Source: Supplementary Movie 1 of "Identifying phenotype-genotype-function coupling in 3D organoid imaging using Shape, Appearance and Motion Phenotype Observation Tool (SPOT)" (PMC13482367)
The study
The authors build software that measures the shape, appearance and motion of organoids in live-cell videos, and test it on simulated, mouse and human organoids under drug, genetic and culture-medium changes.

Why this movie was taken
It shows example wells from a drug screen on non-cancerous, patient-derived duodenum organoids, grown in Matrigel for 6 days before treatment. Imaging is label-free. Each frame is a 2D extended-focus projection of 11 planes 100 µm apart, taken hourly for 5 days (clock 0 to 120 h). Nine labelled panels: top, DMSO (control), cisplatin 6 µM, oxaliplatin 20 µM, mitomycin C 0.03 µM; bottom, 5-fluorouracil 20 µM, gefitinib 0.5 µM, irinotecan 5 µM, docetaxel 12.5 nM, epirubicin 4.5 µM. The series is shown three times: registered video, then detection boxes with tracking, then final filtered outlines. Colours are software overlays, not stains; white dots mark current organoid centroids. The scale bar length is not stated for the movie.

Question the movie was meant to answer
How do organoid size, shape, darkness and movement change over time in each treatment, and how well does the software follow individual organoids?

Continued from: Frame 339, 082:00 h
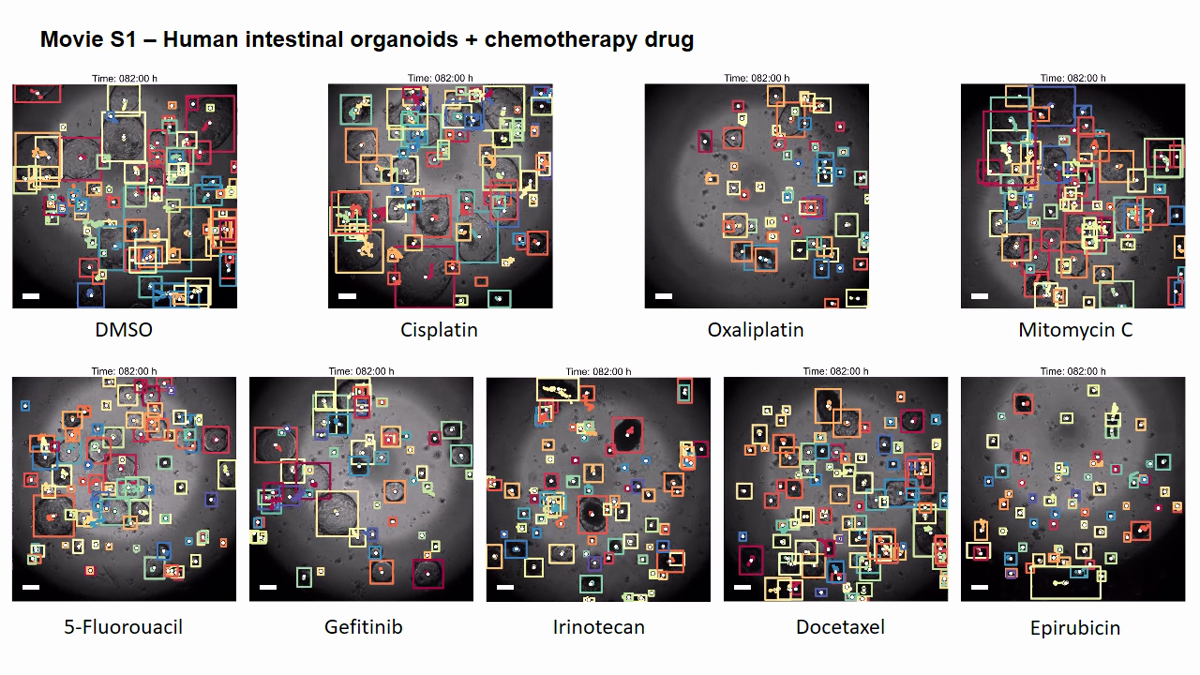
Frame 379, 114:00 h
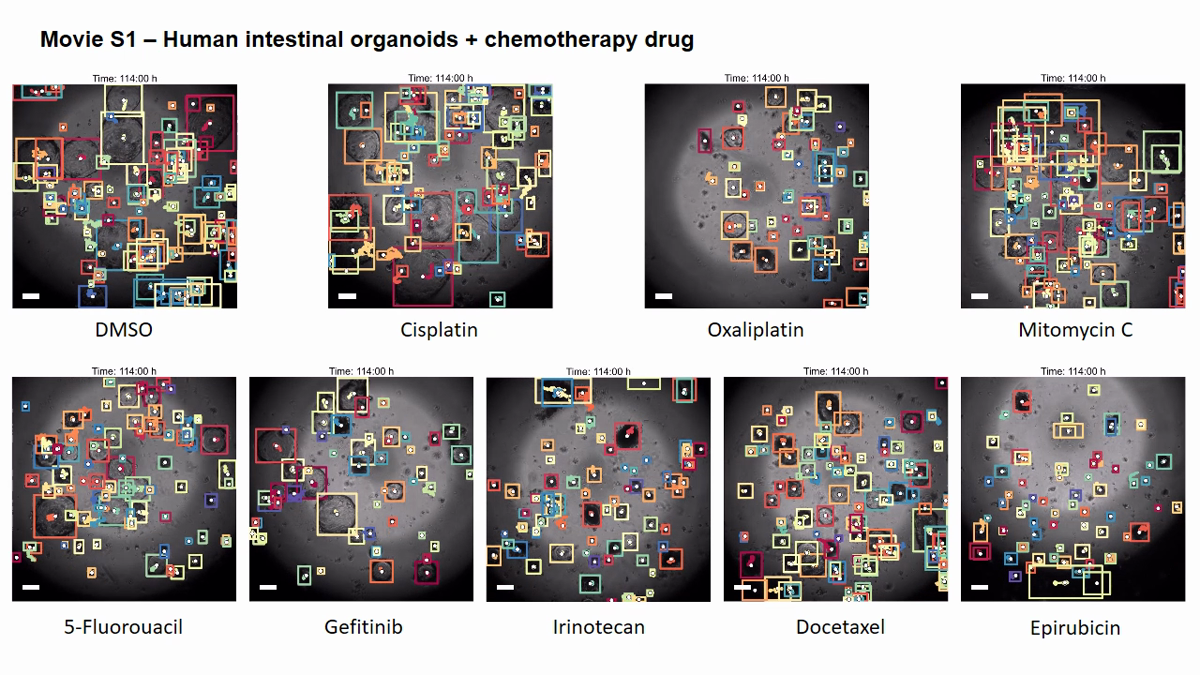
The surviving epithelia have not reached a steady plateau; several leak and refill so that they end near their starting size. One upper DMSO cyst has nearly the same area at 82 and 114 h but loses about a fifth near 88 h and a sixth near 101 h, regrowing each time. Cisplatin's central cyst nearly doubles after its drop at 82 h. Docetaxel's pale-centred organoid halves at 85–88 h, recovers by 98 h and shrinks again near 114 h. Resealing therefore still works in these walls, though not proof that they divide. Gefitinib's central cyst declines slowly by about an eighth, probably as leakage or absorption slightly exceeds secretion.

Other collapses do not reverse here. Oxaliplatin's largest clear cyst crumples at 87–88 h, cisplatin's edge cyst at 107–109 h, and gefitinib's lower right cyst halves at 96–98 h.

Irinotecan's upper mass compacts with no lumen returning, which fits dead cells condensing. The central mass briefly reopens a clear rim at 91–95 h before compacting, its last visible refill. Epirubicin's remnants remain small; the wide box near its upper bodies at 101 h spans empty gel, so it is neither regrowth nor fusion. Most other oxaliplatin organoids stay small without widespread disintegration.

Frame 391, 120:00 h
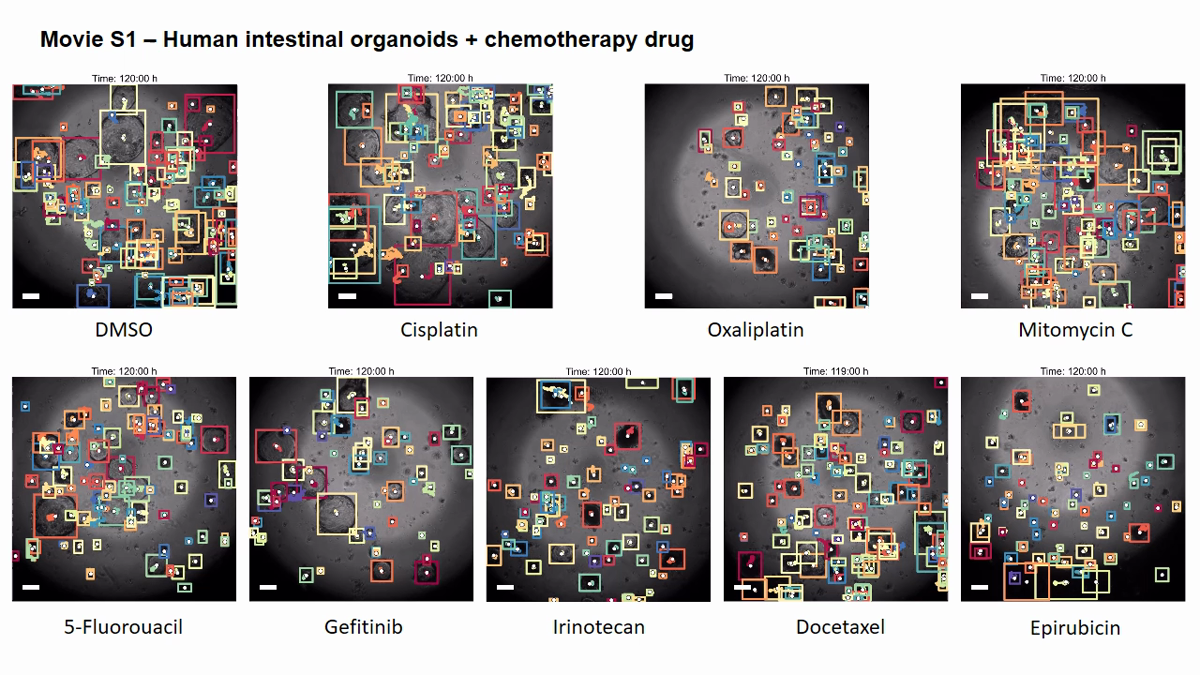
Most organoids hold their extent over these last six hours, but sudden emptying continues. A lower DMSO cyst shrinks sharply at 115–117 h and begins to swell again by 120 h, and gefitinib's clear cyst beside a dark body contracts at 117–118 h. Gefitinib's central cyst, DMSO's upper cyst and cisplatin's large central cyst stay inflated, which means their walls are still sealed. A steady size doesn't prove arrest, because cell division could be balanced by shedding just as secretion is balanced by leakage.

Irinotecan's dense masses and epirubicin's remnants regain no lumen, while docetaxel's pale-centred organoid beside the upper mass lasts to that well's final frame at 119 h. Most isolated organoids have short accumulated tracks, consistent with gel anchorage over five days. The straight track on irinotecan's large upper mass probably records lopsided contraction moving its centre, not migration of the whole organoid.

The boxes that widen or multiply in cisplatin, mitomycin C and epirubicin regroup existing bodies, so they don't indicate late growth or fusion.

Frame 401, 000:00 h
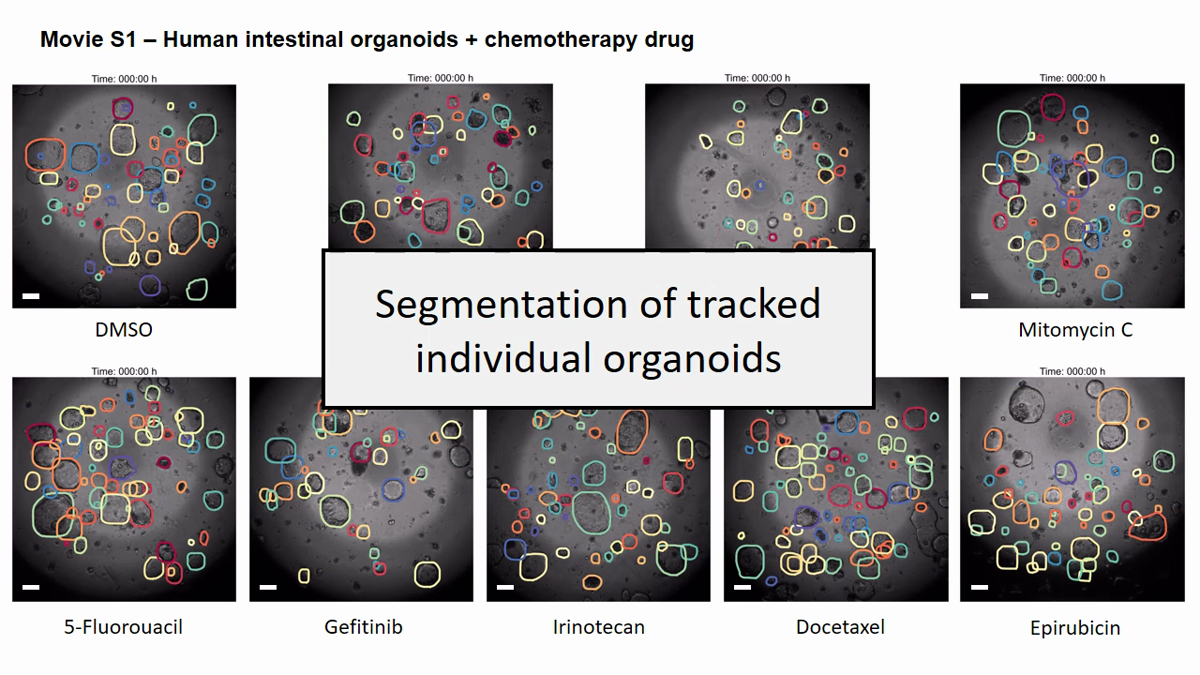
The organoids haven't recovered or regrown: the clock is back at 0 h, so these are the same epithelia before the drugs have acted, now traced along their outer edges.

The outlines add wall shape, which boxes couldn't show. A sealed lumen under even pressure should round its epithelium, and many small organoids are near-circular. Irinotecan's upper cyst is oval, and cisplatin's large lower cyst has flattened sides even at the start. Low luminal pressure, uneven wall stiffness or resistance from the gel could explain this, so irregular shape alone isn't evidence of drug damage. Crossing outlines, as in cisplatin's upper cluster and DMSO's lower pair, may still be organoids at different depths.

Not every epithelium is followed. One of epirubicin's two large upper cysts has no outline, nor do several organoids at the edge of docetaxel's well. Measurements from tracked organoids could therefore miss some of the most dramatic collapses.

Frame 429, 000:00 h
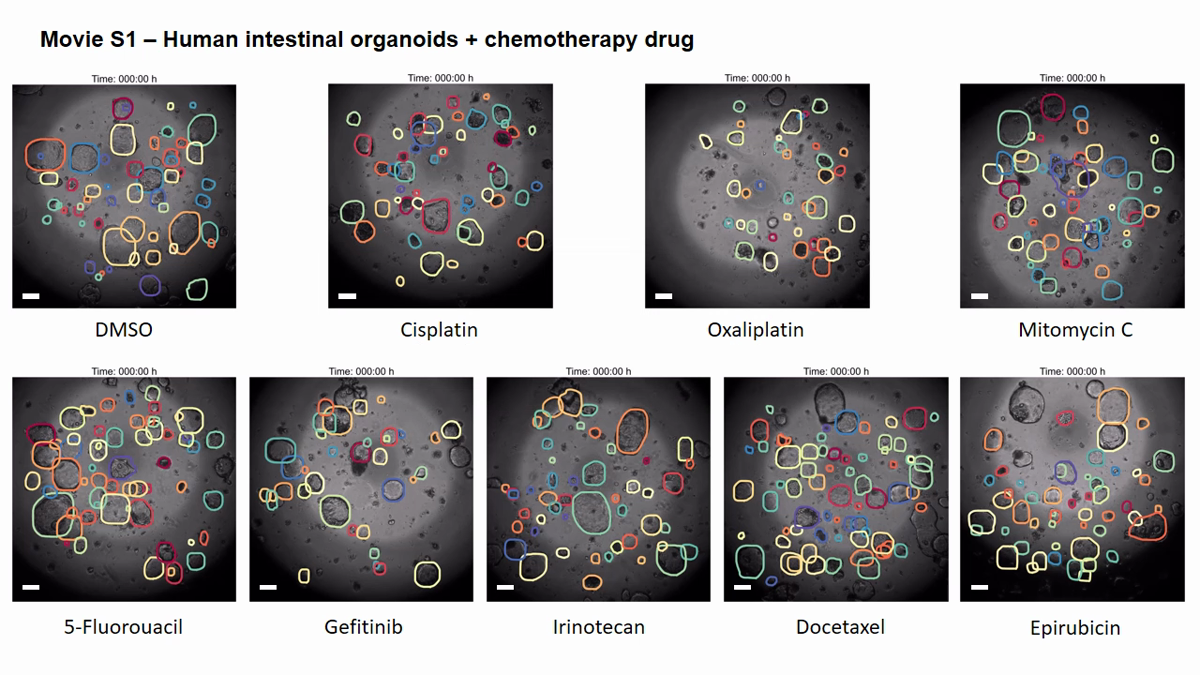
The organoids have not changed: the clock still reads 0 h and the epithelia keep their sizes and shapes, so this interval shows no growth, collapse or drug response.

The fully uncovered wells show more of which biology the outlines can capture. Docetaxel's large uppermost cyst, whose wall later crumpled and whose mass then swelled again, has no outline at this start. Its disruption and apparent resealing could therefore be missing from measurements based on these outlines, as with epirubicin's untraced cyst. In gefitinib, one outline surrounds an organoid but leaves out most of the dark body attached to or overlying it. That body could be compacted dead cells, a collapsed lobe or a separate organoid at another depth, and each reading would give a different starting size and darkness.

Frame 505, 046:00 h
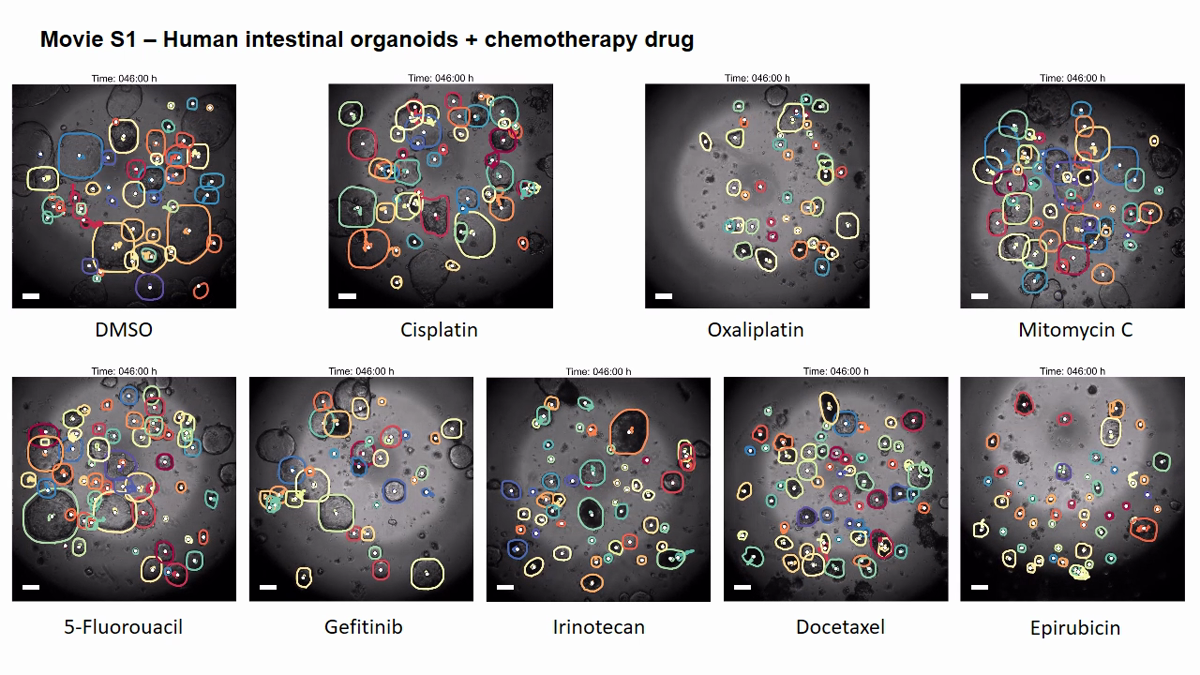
The outlines separate two ways an epithelium loses its lumen. Irinotecan's central cyst dips at 3 h, swells by 16 h, is still inflated at 27 h, and by 37–38 h is a small, darkening oval, fitting a collapsing wall around accumulated dead cells. Cisplatin's central cyst also swells to 27 h, then shrinks within about two hours to a body with concave edges and a still greyish interior. Its wall has probably buckled inward as fluid left, with less death or compaction. Upper and lower DMSO cysts empty and refill in the same interval, so this second route also occurs without drug.

Irinotecan's upper cyst wrinkles by 3 h, then refills, widens and rounds by 27 h before turning opaque; it probably still held pressure while damage accumulated. The small cyst above the central one stays pale, so sensitivity differs between neighbours.

Cisplatin's lower cyst remains inflated at 46 h although its outline has vanished, so a lost trace isn't death. Conversely, docetaxel's uppermost organoid and epirubicin's untraced cyst gain outlines only after darkening or shrinking begins, so their early decline goes unmeasured.

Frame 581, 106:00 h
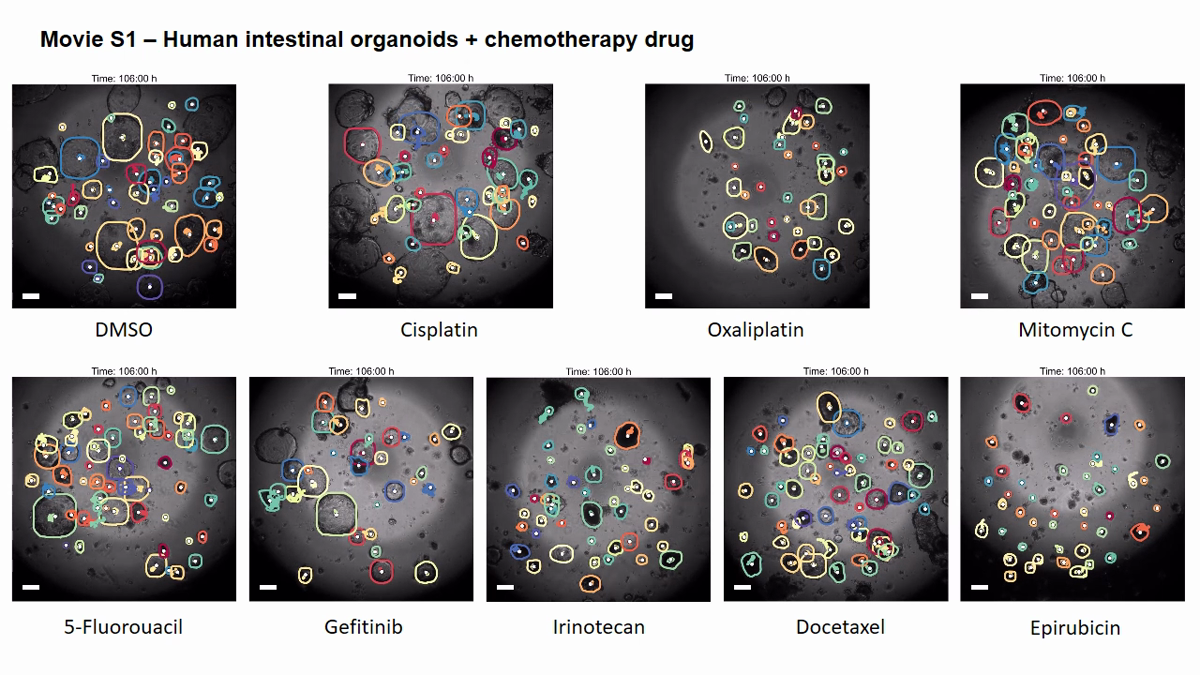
Cisplatin's central cyst shows that a buckled epithelium can recover more than once. Concave and shrunken at 46 h and still small near 63 h, it swells into a large, clear-centred sac by 80 h, loses about half its area by 82 h and refills by 106 h. Its wall probably reseals after each leak and secretion again outpaces leakage; wall cells may also have divided or just stretched. An upper DMSO cyst repeats smaller drops and refills near 69, 88 and 101 h, so the behaviour isn't specific to cisplatin.

Docetaxel's uppermost mass widens until about 76 h and narrows again. Its core pales as it widens and darkens as it narrows, which fits fluid entering and leaving, although swelling debris could contribute. Its pale neighbour is stronger evidence of a surviving lumen, since it refills after two collapses.

5-Fluorouracil's lower edge cyst halves at 72–74 h and then stays smooth but small, suggesting a sudden leak without full refilling. Gefitinib's lower right cyst does the same at 96–98 h, after refilling from an earlier drop near 57 h, beside a larger central one. Irinotecan's masses compact after brief partial refills, epirubicin's stay small, and oxaliplatin's largest clear cyst collapses at 87–88 h while most others barely change.

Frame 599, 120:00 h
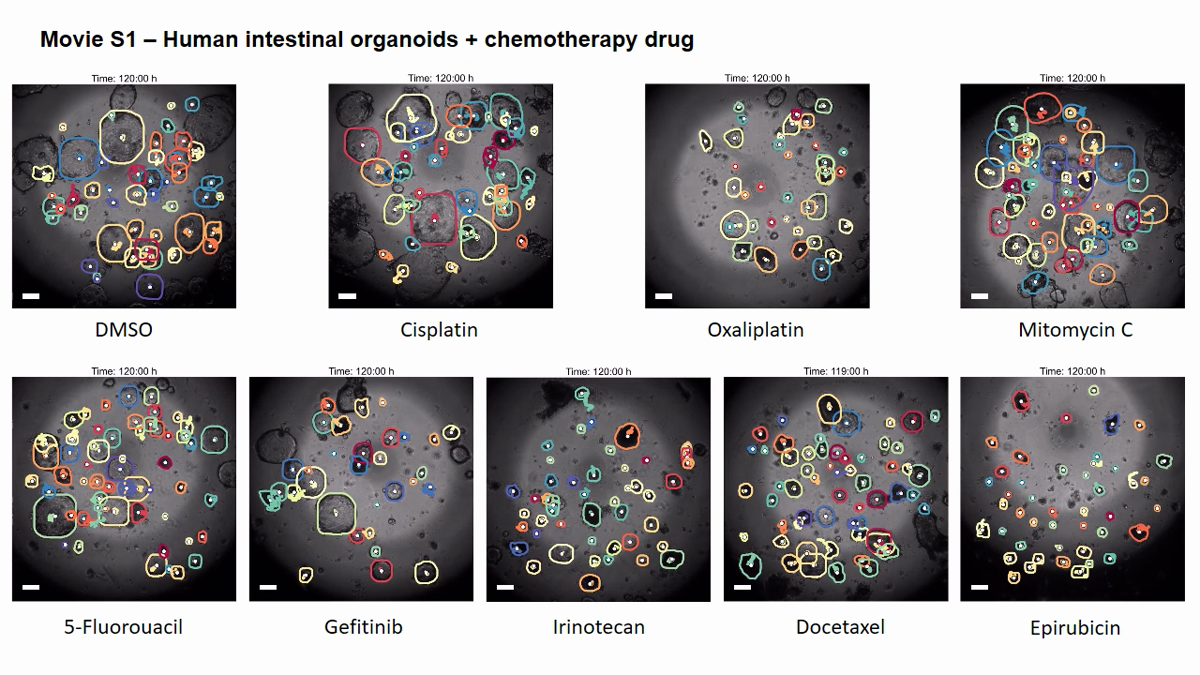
Most epithelia keep late volumes, but lumen failure has not stopped. In cisplatin, the large, untraced cyst at the well's edge is still broad and thin-walled at 107 h and dark and crumpled by 109 h, probably a sudden leak in a wall already losing cells. It does not refill by 120 h, unlike the central cyst nearby, which stays clear and large. The new outline around cisplatin's upper cyst is a change in tracing, not a burst of growth.

DMSO's lower cyst shrinks sharply at 115–117 h and starts to refill while its upper one holds. Gefitinib's central cyst declines slightly, and the clear cyst beside its dark body contracts at 117–118 h. Oxaliplatin's clear cyst enlarges. Docetaxel's pale-centred organoid loses about a third of its area at 111–114 h but keeps a lumen. Irinotecan and epirubicin organoids regain no visible lumens.

Across the screen, a treatment's outcome is therefore a mixture of individual fates, set partly by whether each wall reseals after emptying. Size at one moment depends on where an organoid stands in that cycle, so stable outlines alone cannot establish viability, division or complete recovery.

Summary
Each organoid is a duodenal epithelium that holds a fluid-filled lumen if its wall stays sealed and secretion keeps up with leakage and absorption. Its main behaviour here, in DMSO too, is slow filling and sudden emptying: cysts lose up to half their projected area or more within one to three hours and often refill over many hours. Other epithelial organoids show similar size oscillations, modelled as wall rupture under pressure (PMC7903752). The treatments differ in whether refilling continues.

DMSO, cisplatin and gefitinib kept large cysts to 120 h despite repeated or isolated collapses; mitomycin C and 5-fluorouracil had mixed outcomes. Oxaliplatin organoids mostly stayed small, though the largest clear one collapsed at 87–88 h. Epirubicin's large cysts shrank by 22 h; one partly refilled, then failed at 47–50 h. Docetaxel's uppermost cyst darkened from about 11 h and crumpled by 32 h; its mass swelled and paled until about 76 h, while a pale-centred neighbour collapsed and refilled to 119 h. Irinotecan's central cyst inflated to 28 h, collapsed by 34 h, darkened by 47 h and then compacted after brief partial refills. These patterns probably reflect arrest, wall-cell death and leakage, but label-free images can't separate division, death and transport.

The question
The movie answers this partly. Comparing 0 h with 120 h shows size and darkness most clearly: epirubicin and irinotecan organoids end small or dense, most oxaliplatin ones stay small, and cisplatin and gefitinib retain large cysts. Shape changes whenever walls crumple or buckle, as in cisplatin at 28–30 h and docetaxel at 25–32 h. Because DMSO cysts also collapse, one time point can mislead; size must be followed through the cycle. Movement is mostly limited, and some apparent displacement is lopsided contraction.

The software follows many isolated organoids well. At 82 h, however, boxes nest or enclose empty gel, and outlines miss epirubicin's large cyst at 0 h and cisplatin's collapsing edge cyst late on. One shown well per treatment, without plotted measurements, leaves effect sizes unsettled.

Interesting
1. Irinotecan's central cyst dipped at 3 h, swelled about 50% above its starting area, collapsed, then reopened a clear rim around its dark core at 72–82 and 91–95 h. The volume changes are clear; their cause is not. SN-38 damage may leave secretion intact in some wall cells while others die. Test with CFTR inhibitors, a barrier-permeability dye and a live caspase reporter, against DMSO cysts of matched starting size.

2. Cisplatin's central cyst emptied at 28–30 and 80–82 h and refilled each time, much as an upper DMSO cyst did. I'm confident of the cycles, but only moderately that each is a leak and reseal. Dextran exclusion, junction imaging and EdU labelling would separate resealing, transport and division, and replicate wells would show whether drugs change the refilling rate.

3. Oxaliplatin organoids mostly stayed small while several cisplatin cysts expanded, although both drugs bind DNA. At equal doses in lung cancer cells, oxaliplatin but not cisplatin significantly inhibits ribosomal RNA synthesis (PMC8131322), but oxaliplatin's higher dose here, uptake or different starting organoids could explain it. Confidence in the mechanism is low. Test matched platinum–DNA adduct levels in replicate wells, measuring nucleolar stress, p53 and EdU.

